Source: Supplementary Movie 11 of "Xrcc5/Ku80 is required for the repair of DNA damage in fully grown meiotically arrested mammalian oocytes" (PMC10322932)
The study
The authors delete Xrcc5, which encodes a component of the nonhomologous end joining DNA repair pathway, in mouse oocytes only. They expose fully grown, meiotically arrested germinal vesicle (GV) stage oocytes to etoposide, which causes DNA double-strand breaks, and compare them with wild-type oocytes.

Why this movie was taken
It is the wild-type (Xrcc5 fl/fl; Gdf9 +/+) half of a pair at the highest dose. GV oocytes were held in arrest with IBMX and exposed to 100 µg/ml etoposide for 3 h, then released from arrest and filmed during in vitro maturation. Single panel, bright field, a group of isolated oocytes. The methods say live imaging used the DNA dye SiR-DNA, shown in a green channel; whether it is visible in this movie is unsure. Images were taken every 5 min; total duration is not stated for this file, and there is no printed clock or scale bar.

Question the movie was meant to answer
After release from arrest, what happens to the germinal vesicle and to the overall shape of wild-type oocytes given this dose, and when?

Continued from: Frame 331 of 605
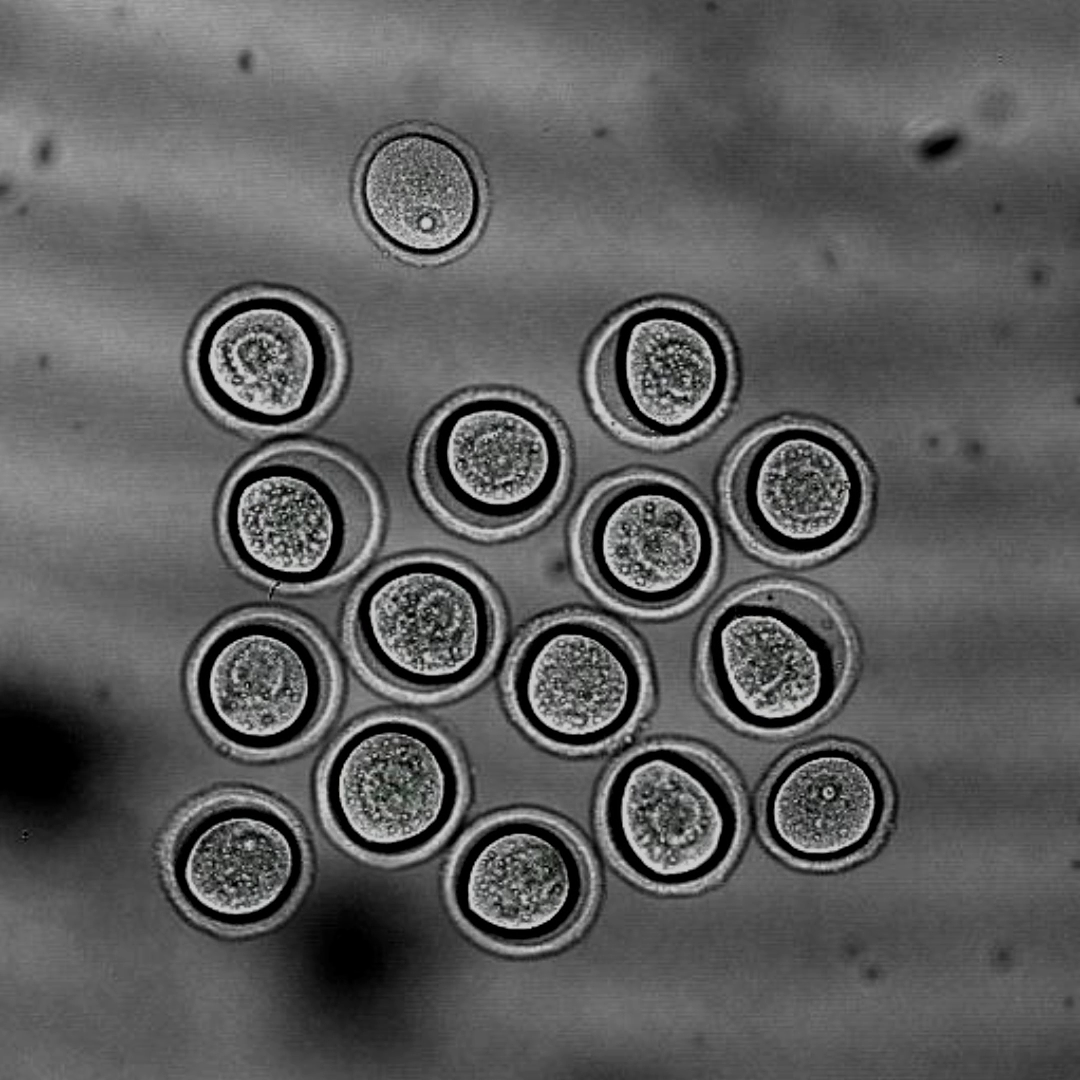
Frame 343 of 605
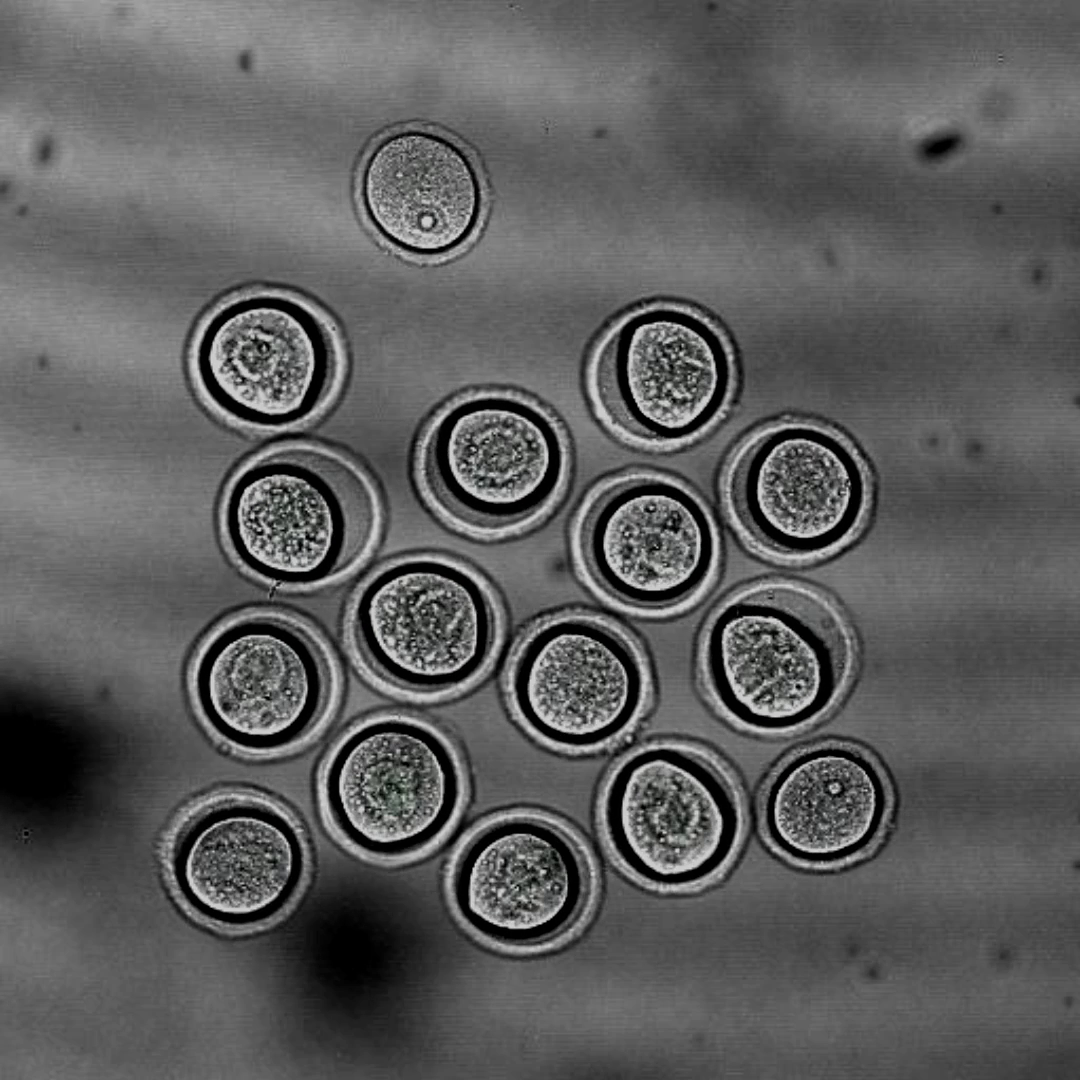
The lower-left oocyte has very probably passed germinal vesicle breakdown. In the two new images of this interval, to about 8.5 h on the 15 min estimate, its nucleolus does not return and even the leftover faint granule is lost in evenly granular cytoplasm. A nucleolus out of focus could still be hidden for two images, but fourteen of sixteen oocytes have probably resumed meiosis. The isolated and lower-right oocytes keep sharp nucleoli and remain in prophase arrest.

None of the fourteen has divided or extruded a polar body, and untreated oocytes would only start about an hour from now. Their organelles are mobile: the ring in the round top-centre oocyte is clearer around a central zone, a ring is again distinct in the angular lower-right cell, and the upper-left one persists. Rings that re-form in the same central region favour organelles gathering around a spindle or chromosome mass that has stayed central, although clustering remains possible without visible chromosomes.

The right-hand oocyte's indented edge is slowly smoothing, and no cell lyses.

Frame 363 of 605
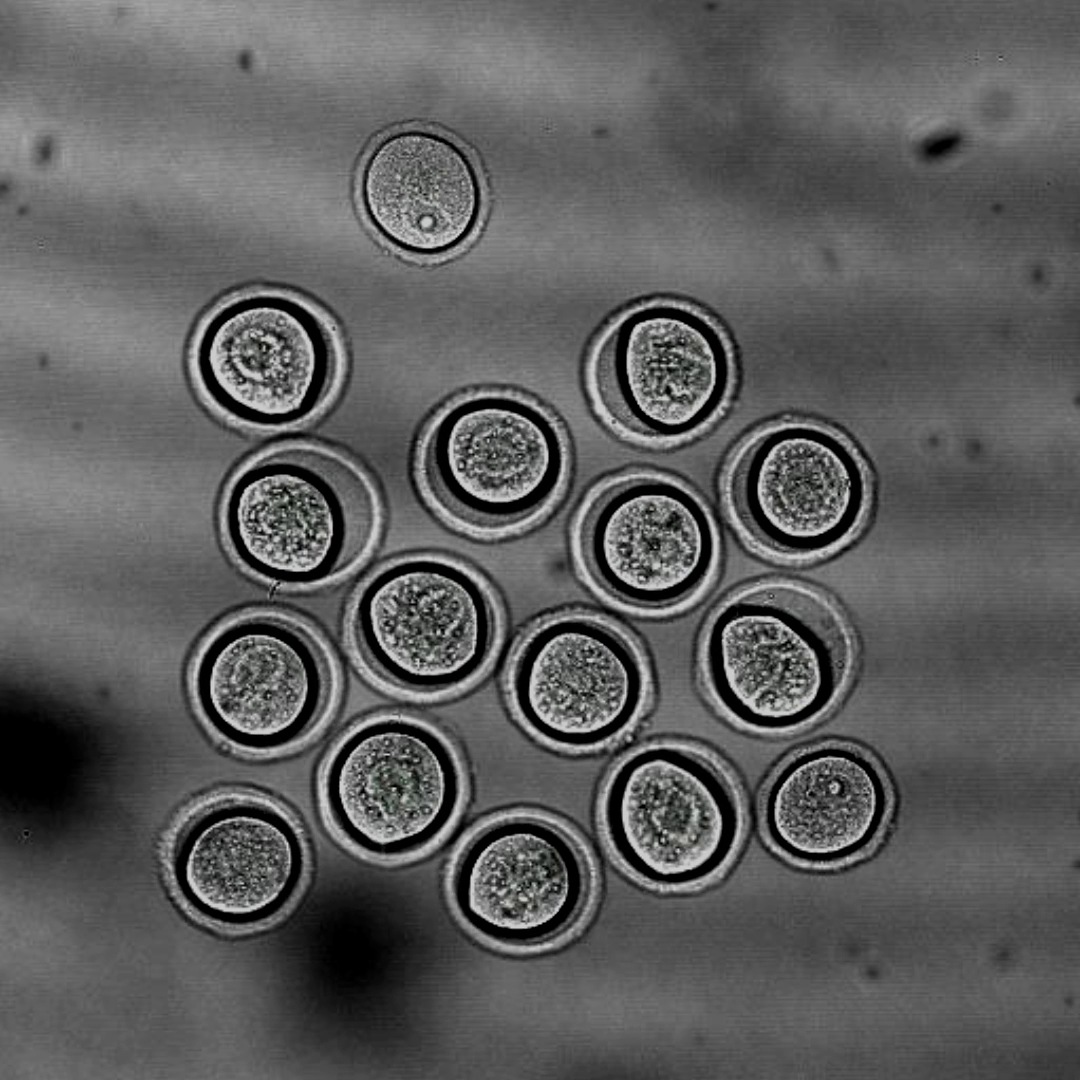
The fourteen oocytes past germinal vesicle breakdown remain undivided at about 8.75 h on the 15 min estimate, with no furrow or polar body, and untreated oocytes are only about to begin. Their cytoplasm keeps moving. In the upper-right oocyte a linear streak of granules breaks up and darker granules regroup across the middle of the cell, while its flattened cortex barely changes. The left-edge oocyte loses a faint circular granule outline, but the upper-left one holds its central ring.

Continued organelle movement is probably driven by actin or microtubules, so these cells seem alive. Because granules form streaks and patches as well as rings, a single pattern is weak evidence for a spindle; the rings that recur in the same central place are better evidence.

The right-hand oocyte goes on losing its indentation, as its cortex relaxes toward a rounder shape.

The isolated and lower-right oocytes keep their nucleoli and fine, evenly granular cytoplasm, consistent with continued prophase arrest. The lower-left cell's nucleolus stays absent, further supporting its late breakdown.

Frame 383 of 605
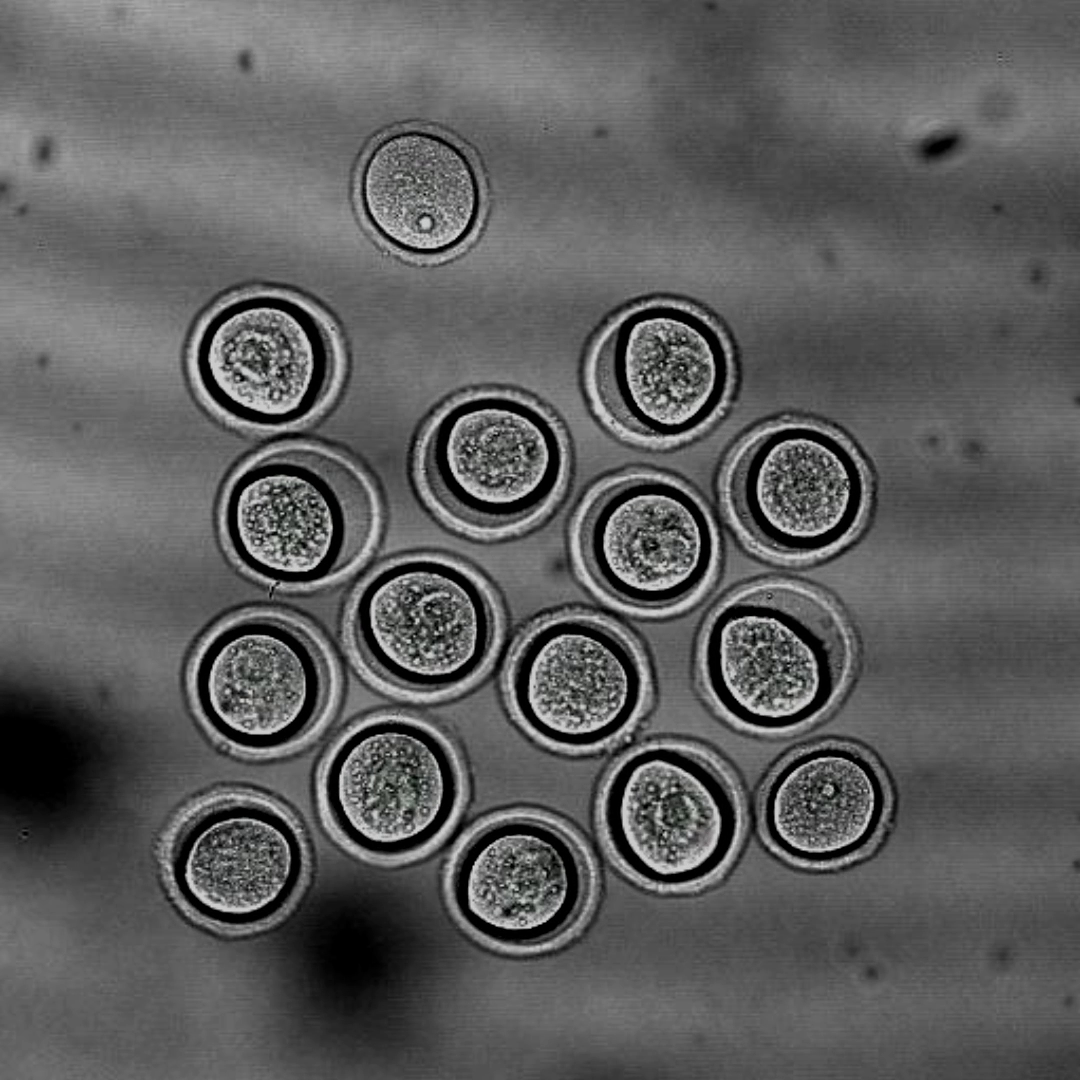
The fourteen oocytes past germinal vesicle breakdown still do not divide at about 9.25 h on the 15 min estimate, just before the first polar bodies in this study's untreated oocytes. Their cytoplasm keeps reorganising. In the oocyte right of centre, scattered dark granules disperse and a ring gathers around a central zone, while an arc of granules forms in the oocyte to its left, left of centre. The angular lower-right cell keeps its ring. Cytoskeletal transport is probably still working, and such rings fit a central spindle, but without visible chromosomes they cannot confirm one.

The right-hand oocyte's upper edge now carries small dark bumps against the perivitelline space. These could be early cortical blebs or debris, and the cell remains whole.

The lower-right prophase oocyte's nucleolus shifts slightly and becomes smaller and fainter. The lower-left cell faded before its late breakdown, but a nucleolus moving out of focus looks the same, so I still count this one as arrested. The isolated oocyte's nucleolus stays sharp.

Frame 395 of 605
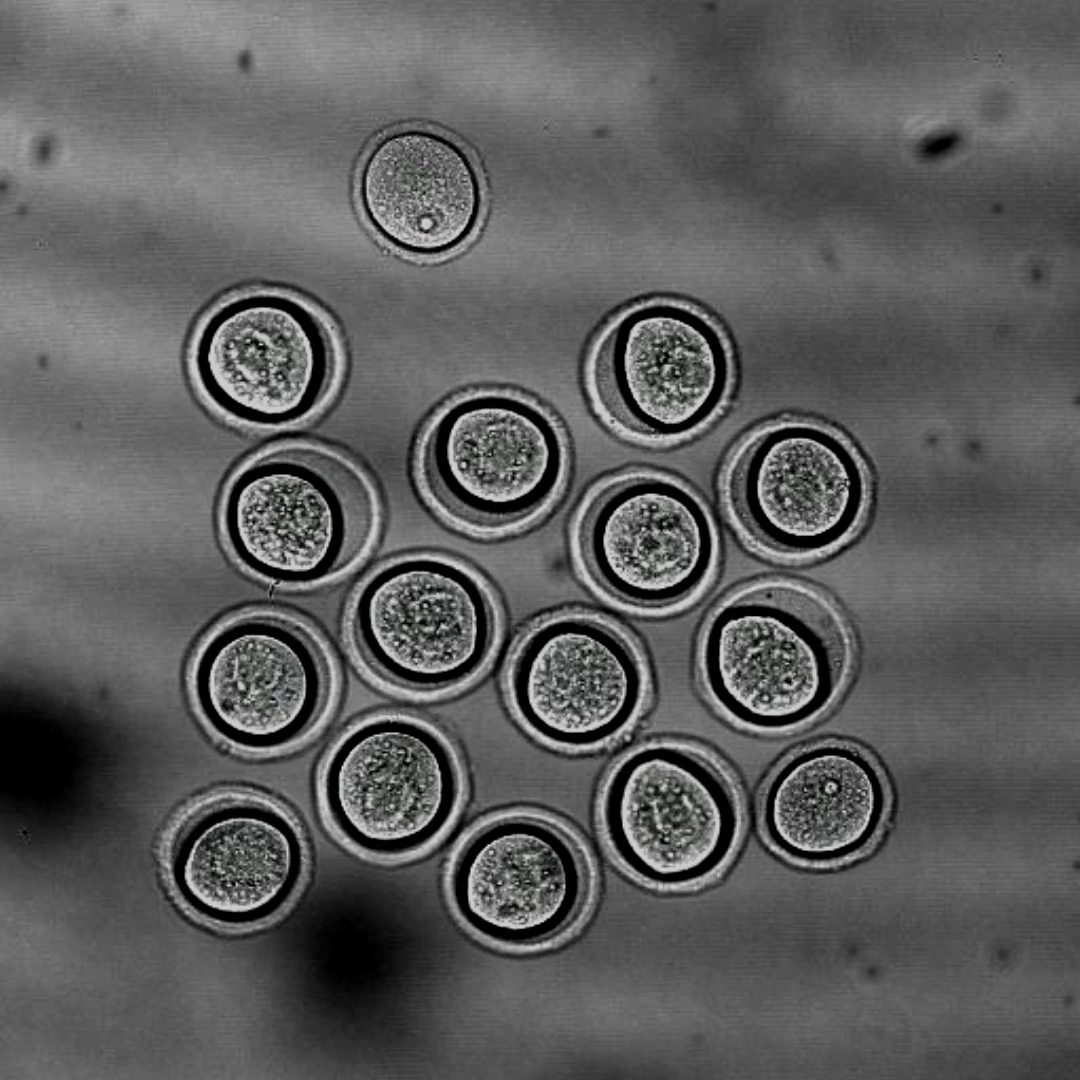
The fourteen oocytes past germinal vesicle breakdown remain alive but undivided at about 9.75 h on the 15 min estimate, with no furrow or polar body. The first untreated oocytes in this study extrude theirs at about 9.5 h, so this group is only now entering its normal window. The right-hand oocyte's upper edge loses most of its small dark bumps and looks smoother, with a shallower indentation. That weakens the case for early blebbing: the bumps were either debris or minor cortical protrusions that were retracted, and the cell has not fragmented.

Organelles keep shifting inside these cells. The arc of granules in the oocyte left of centre breaks up, and the rings in the round top-centre and angular lower-right cells become less distinct. This turnover fits continuing cytoskeletal transport and makes any one ring poor evidence for a stable spindle.

The lower-right prophase oocyte keeps a distinct nucleolus, so its earlier fading was probably a focus change rather than the start of breakdown. It and the isolated oocyte still appear arrested, leaving two of sixteen with a germinal vesicle.

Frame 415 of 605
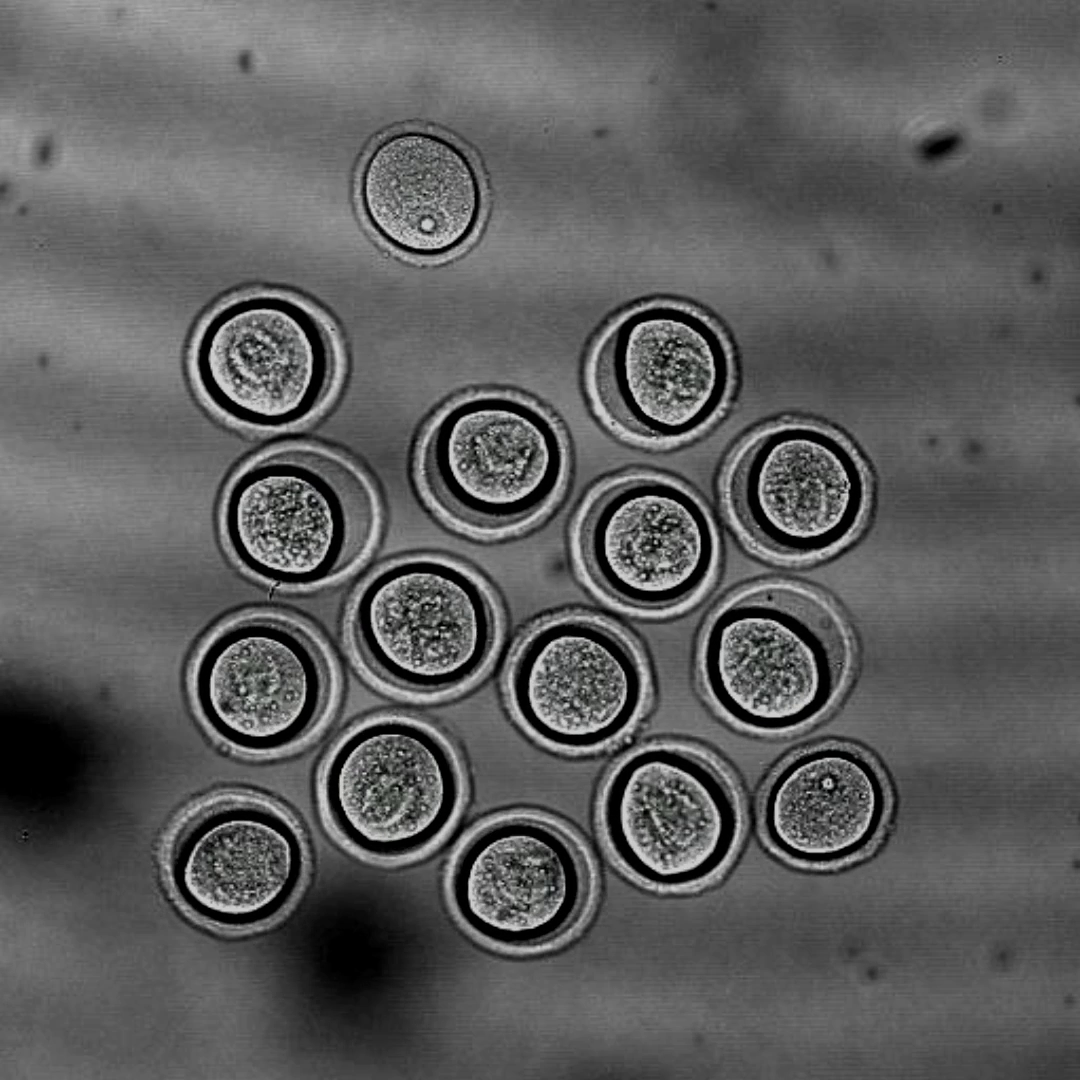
The fourteen oocytes past germinal vesicle breakdown remain undivided at about 10.25 h on the 15 min estimate, with no furrow, polar body or lysis, while their cytoplasm keeps turning over. In the upper-left oocyte the central ring becomes a long, oval set of granule lines, and in the angular lower-right cell the ring gives way to a diagonal streak. The arc in the left-edge oocyte loosens into scattered granules. Organelles lined up along microtubule or actin bundles could make such streaks, but they form and dissolve within hours, so they do not establish a spindle.

The cortex changes more slowly than the interior and in one direction: the right-hand and upper-left oocytes keep rounding up, while the angular lower-right and upper-right cells hold their outlines. The right-hand oocyte shows no new bumps, further evidence against progressive blebbing.

The isolated and lower-right oocytes still hold sharp nucleoli. The lower-right one's lies slightly nearer the cortex, probably from small nuclear movement, and both cells still look prophase-arrested.

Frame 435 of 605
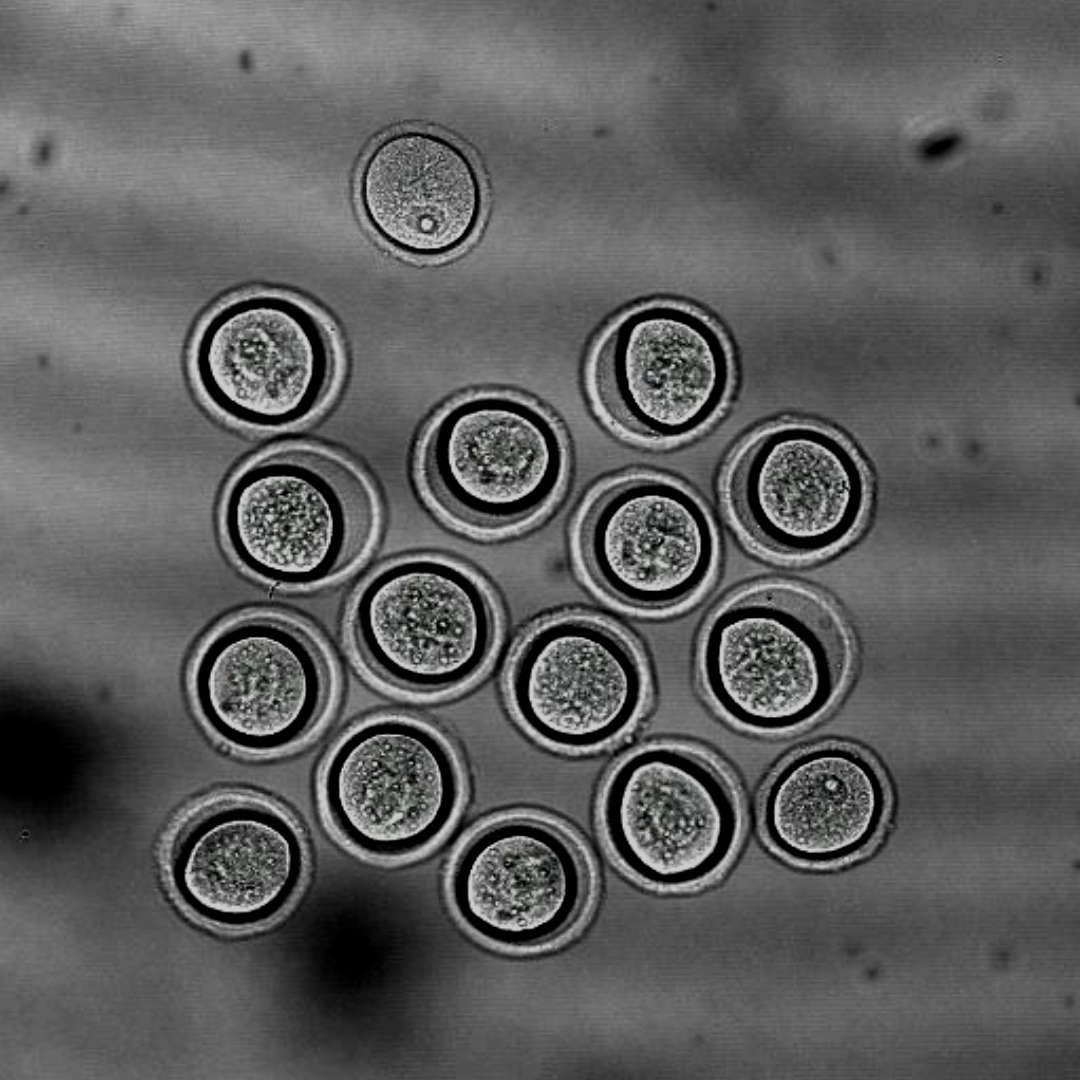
The fourteen oocytes past germinal vesicle breakdown remain undivided and intact at about 10.5 h on the 15 min estimate. Only one new image falls in this interval. In the upper-left cell the long oval granule lines loosen toward a central cluster, and the angular lower-right cell loses its diagonal streak to scattered granules. Transport therefore probably continues, but those streaks did not mark a stable spindle axis. The absence of polar bodies begins to matter, since the earliest untreated oocytes would have divided by now, though most would not.

The isolated prophase-arrested oocyte still holds its germinal vesicle. In this single image a fine straight line crosses its otherwise even cytoplasm, and its nucleolus keeps its dark rim without moving. One image cannot separate a cytoskeletal or membrane bundle from a focus effect. The lower-right oocyte's nucleolus looks softer, yet remains visible, so neither cell shows breakdown.

